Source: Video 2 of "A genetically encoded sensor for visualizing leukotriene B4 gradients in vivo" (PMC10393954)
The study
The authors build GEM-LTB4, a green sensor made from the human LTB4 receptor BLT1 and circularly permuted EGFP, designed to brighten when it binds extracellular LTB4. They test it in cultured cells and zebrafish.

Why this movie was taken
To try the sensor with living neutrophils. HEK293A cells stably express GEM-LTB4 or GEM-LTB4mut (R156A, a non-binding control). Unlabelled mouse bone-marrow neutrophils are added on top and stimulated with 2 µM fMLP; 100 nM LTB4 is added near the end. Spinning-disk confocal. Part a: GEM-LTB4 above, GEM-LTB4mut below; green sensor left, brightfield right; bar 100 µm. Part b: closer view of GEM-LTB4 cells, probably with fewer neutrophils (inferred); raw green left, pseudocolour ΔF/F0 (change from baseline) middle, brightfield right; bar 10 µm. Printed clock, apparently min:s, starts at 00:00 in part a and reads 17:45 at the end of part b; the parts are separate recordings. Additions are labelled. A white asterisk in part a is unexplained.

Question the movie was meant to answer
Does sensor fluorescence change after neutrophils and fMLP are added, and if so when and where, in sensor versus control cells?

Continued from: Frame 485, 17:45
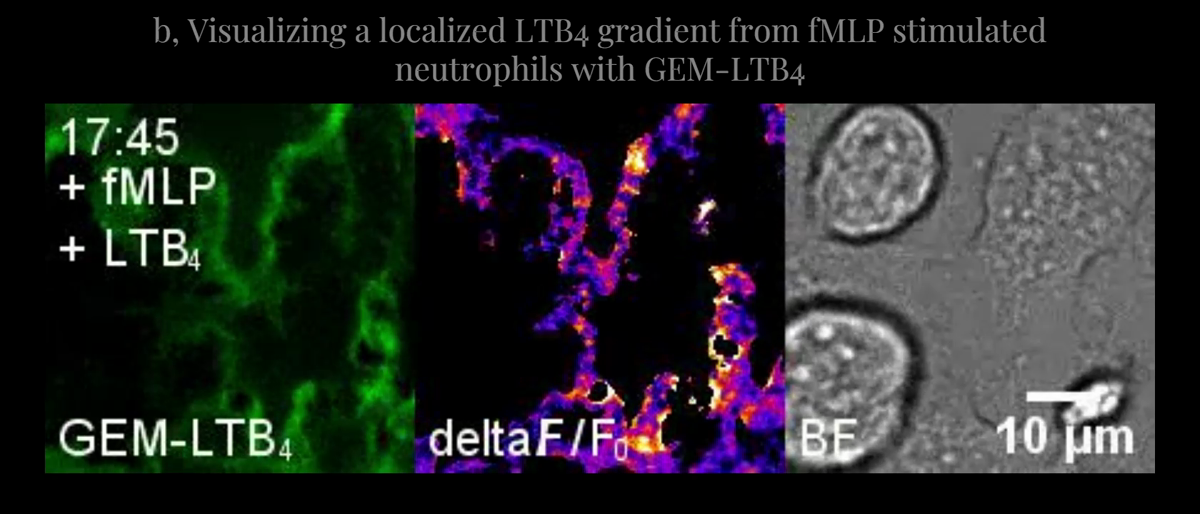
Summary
Neutrophils act as the LTB4 source and GEM-LTB4 on HEK membranes as the detector. fMLP probably drives both neutrophil polarisation and LTB4 synthesis, though synthesis itself is not visible. In part a, neutrophils and fMLP are labelled at 02:00 and both lawns then dim. GEM-LTB4 membranes turn upward from about 06:00, first near the asterisk and two to three minutes later in the far corner. They regain baseline near 09:00, are about 16% above it at 11:00, and level off near 29% by 18:20 as neutrophil number also levels off. Added LTB4 raises the signal by about 20% from 32:00, so the sensor had not been saturated; the mutant never brightens comparably. In part b, fMLP is on at 00:15 and a neutrophil is wedge-shaped at 04:00 without lighting the sensor. Membrane between it and a second neutrophil brightens from 05:00 to about 1.8 times baseline, with weaker, later rises farther away; the signal fades steadily from about 07:30 and is sparse by 12:15. Added LTB4 lights nearly all borders at 14:45, including those that had faded, and the signal lasts to 17:45 with few neutrophils left. Local release thus probably rises and falls, while many neutrophils together sustain a lawn-wide level.

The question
Partly answered. Fluorescence rises after neutrophils and fMLP in GEM-LTB4 cells but not in mutant cells: compare 00:00, 11:00, 22:00 and 33:00 in part a. The rise spreads across the lawn between about 07:00 and 11:00, which supports LTB4 build-up and binding; what starts it near the asterisk is not shown. Because both additions are labelled in the same frame, the effect of fMLP cannot be separated from that of neutrophils arriving. Part b places the response: it begins beside two neutrophils at 05:00 and weakens with distance, but there is no mutant control and HEK borders move. The bright spot on a distant border at 12:15 is probably such an artefact. The jump at 14:45 shows the sensor still worked, not where earlier LTB4 came from.

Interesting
First, the neutrophil pair keeps changing shape until 14:30 although nearby sensor signal is sparse by 12:15. LTB4 release may shut off sooner than motility. Sensor unbinding should not hide this, since an antagonist clears most of the signal within about a minute in a companion recording. Confidence is moderate, since focus and border movement could mimic fading. Test: pair the sensor with a membrane reference and neutrophil calcium imaging, with mutant cells and 5-lipoxygenase inhibition.

Second, one round neutrophil never polarises although a neighbour about 17 µm away does. Neutrophils may differ in maturity, receptor level or viability. The observation is fairly secure, but it is one cell. Test: track many cells with maturity, formyl-receptor and viability markers.

Third, after LTB4 addition in part a the elongated share of neutrophils over the sensor lawn falls from about half to a third by 32:40 and recovers by 33:40. Uniform ligand may briefly erase polarity before it rebuilds. Confidence in the shape change is moderate; confidence in the cause is low, because fluid flow could do the same and the dip over the mutant lawn is smaller. Test: add vehicle at matched flow, and compare BLT1-deficient neutrophils carrying an actin reporter.

